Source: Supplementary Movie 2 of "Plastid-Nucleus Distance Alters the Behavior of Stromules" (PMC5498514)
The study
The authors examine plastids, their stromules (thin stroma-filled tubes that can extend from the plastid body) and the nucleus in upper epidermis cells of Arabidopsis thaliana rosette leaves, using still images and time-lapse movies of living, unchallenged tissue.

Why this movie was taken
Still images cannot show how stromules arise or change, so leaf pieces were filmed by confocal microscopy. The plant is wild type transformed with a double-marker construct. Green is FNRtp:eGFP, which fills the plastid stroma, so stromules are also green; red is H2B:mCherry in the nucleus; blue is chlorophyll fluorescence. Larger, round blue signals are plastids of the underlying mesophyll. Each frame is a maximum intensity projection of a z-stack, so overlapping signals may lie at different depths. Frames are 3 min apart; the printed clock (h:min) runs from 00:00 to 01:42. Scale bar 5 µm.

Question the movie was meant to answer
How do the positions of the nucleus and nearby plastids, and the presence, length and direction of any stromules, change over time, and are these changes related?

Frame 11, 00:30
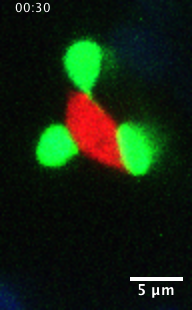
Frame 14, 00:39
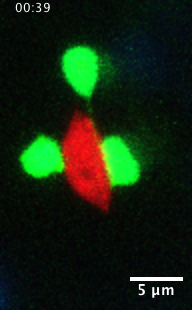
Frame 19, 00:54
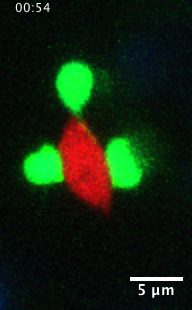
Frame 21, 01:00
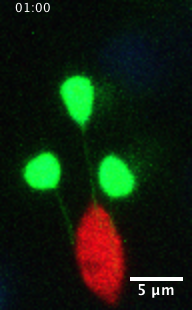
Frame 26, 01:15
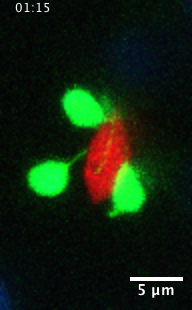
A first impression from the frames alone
Three stromules are drawn out together behind a running nucleus, each from where its plastid had been touching it. Frames: the nucleus runs about 8.5 µm in 6 min and tubes appear from all three plastids within the same interval. They trail the nucleus. Their ends lie at the rear tip, the middle and nearer the front, matching the order in which the plastid bodies had been pressed against it just before. Established: stromules are usually discussed as extending actively along the cytoskeleton, or as guiding or anchoring nuclei. Inference: here stromules look like passive products of earlier contact plus nuclear movement, so a stromule pointing at a nucleus in a still image need not have grown toward it. Shared cytoskeletal tracks remain an alternative.

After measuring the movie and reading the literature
A moving nucleus draws out three plastid tubes
In one leaf cell, as the nucleus slides away from three plastids it had been touching, thin tubes lengthen between each plastid and the nucleus, which is what the authors themselves report and draw from this same movie.

In one epidermal cell three plastids sit against the nucleus. Between 00:54 and 01:00 the nucleus moves 8.5 µm while the plastid bodies move 0.5-1.4 µm. By 01:00, 3 of 3 plastids have a thin tube toward or over the nucleus, about 5-9 µm long. Neither field drift nor repeated frames explain this.

What could not be tested comes first: 3 min sampling, flat projections and no filament or ER label leave the cause open. Three details also went against the first reading. The tubes do not start together: the top plastid is drawn to a point at 00:51, has a tube at 00:54, and made one earlier at 00:39; the other two appear at 00:57. The top tube ends half-way between nuclear centre and rear pole, not at the tip. And the ends match the earlier contacts in order but only within about 1.8 µm; with three plastids that order is weak evidence.

The stronger evidence is motion. From 00:51 to 01:03 the ends move with the nucleus (slope 0.92, 8 pooled steps), including through its reversal, and the nucleus had shifted 2.8 µm before the left and right tubes became visible. That suits an envelope patch held at or near the nucleus. From 01:06 to 01:15 the ends stop following (slope 0.00, 7 steps), and the right end is left outside the nucleus, so any hold slips or releases. Active growth along a shared track remains a real rival. Ends were placed by hand, because automatic tracing failed on touching or dim tubes.

In Movie 3 about 3 of 4 nearby plastids gain a tube as the nucleus leaves, but the one end that can be followed lags the nucleus by about 2 µm. Movie 1 is too coarse. Both usable movies were picked by the authors to show the effect.

None of the main point is new. The abstract says these stromules are pulled out of nucleus-associated plastids by opposing movement; the Discussion says tips are anchored at or near the nucleus and that stills could mislead. Figure 8A shows this run and 8D draws the mechanism. Figure 7 adds counts of initiation and orientation. The first reader recovered the paper's own conclusion, including the shared-cytoskeleton caveat in part. What is left, ends slipping on return in one cell, is minor.

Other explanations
1. Shared track: stromules extend actively along the same actin or microtubule bundle on which the nucleus moves. About 24%. For: stromules extend along microtubules and anchor on actin in N. benthamiana (PMC5815851); tubes nearly parallel at frame 21; ends not fixed to the nucleus later. Against: three ends match nuclear steps and reverse in the same 3 min frame. Not excluded.
2. Active reaching toward the nucleus. About 4%. Against: plastids already touched it, and tubes shorten as it returns.
3. Projection or drift artefact. About 2%. Against: bodies and nucleus move differently, tubes resolved on dark background at frame 21.
4. ER coupling (PMC10726010, seen in search only) is a version of the best explanation; untestable here.

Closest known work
PMC5498514 (source, opened): same movie, same event, same inference. Left as new: only the along-nucleus order of the ends and their slipping on return, in one cell.
PMC5815851 (opened at passages): N. benthamiana stromules extend along microtubules, anchor to actin around the nucleus and guide chloroplasts to it; cites the source for keeping contact with moving nuclei. Differs: extension is active, and it is the chloroplast that moves.
PMC7209948 (opened at passages): review; chloroplasts and nucleus tethered through actin and CHUP1/KAC proteins. Supports a tether, not tube pulling.
PMC10726010 (title and abstract only): plastid-ER contact sites linked to stromule behaviour.

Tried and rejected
Automatic geodesic tracing merged touching tubes and missed dim ones at frame 21; hand-placed ends used instead. Constant stroma in a stretching tube: integrated signal was not constant (top about 9,100, 10,200, 17,700, 17,800 units in frames 20-23), confounded by motion during the z-stack, focus and red overlap. A permanent fixed attachment point: rejected by frames 23-26. Testing contact order in Video3: ends hidden.

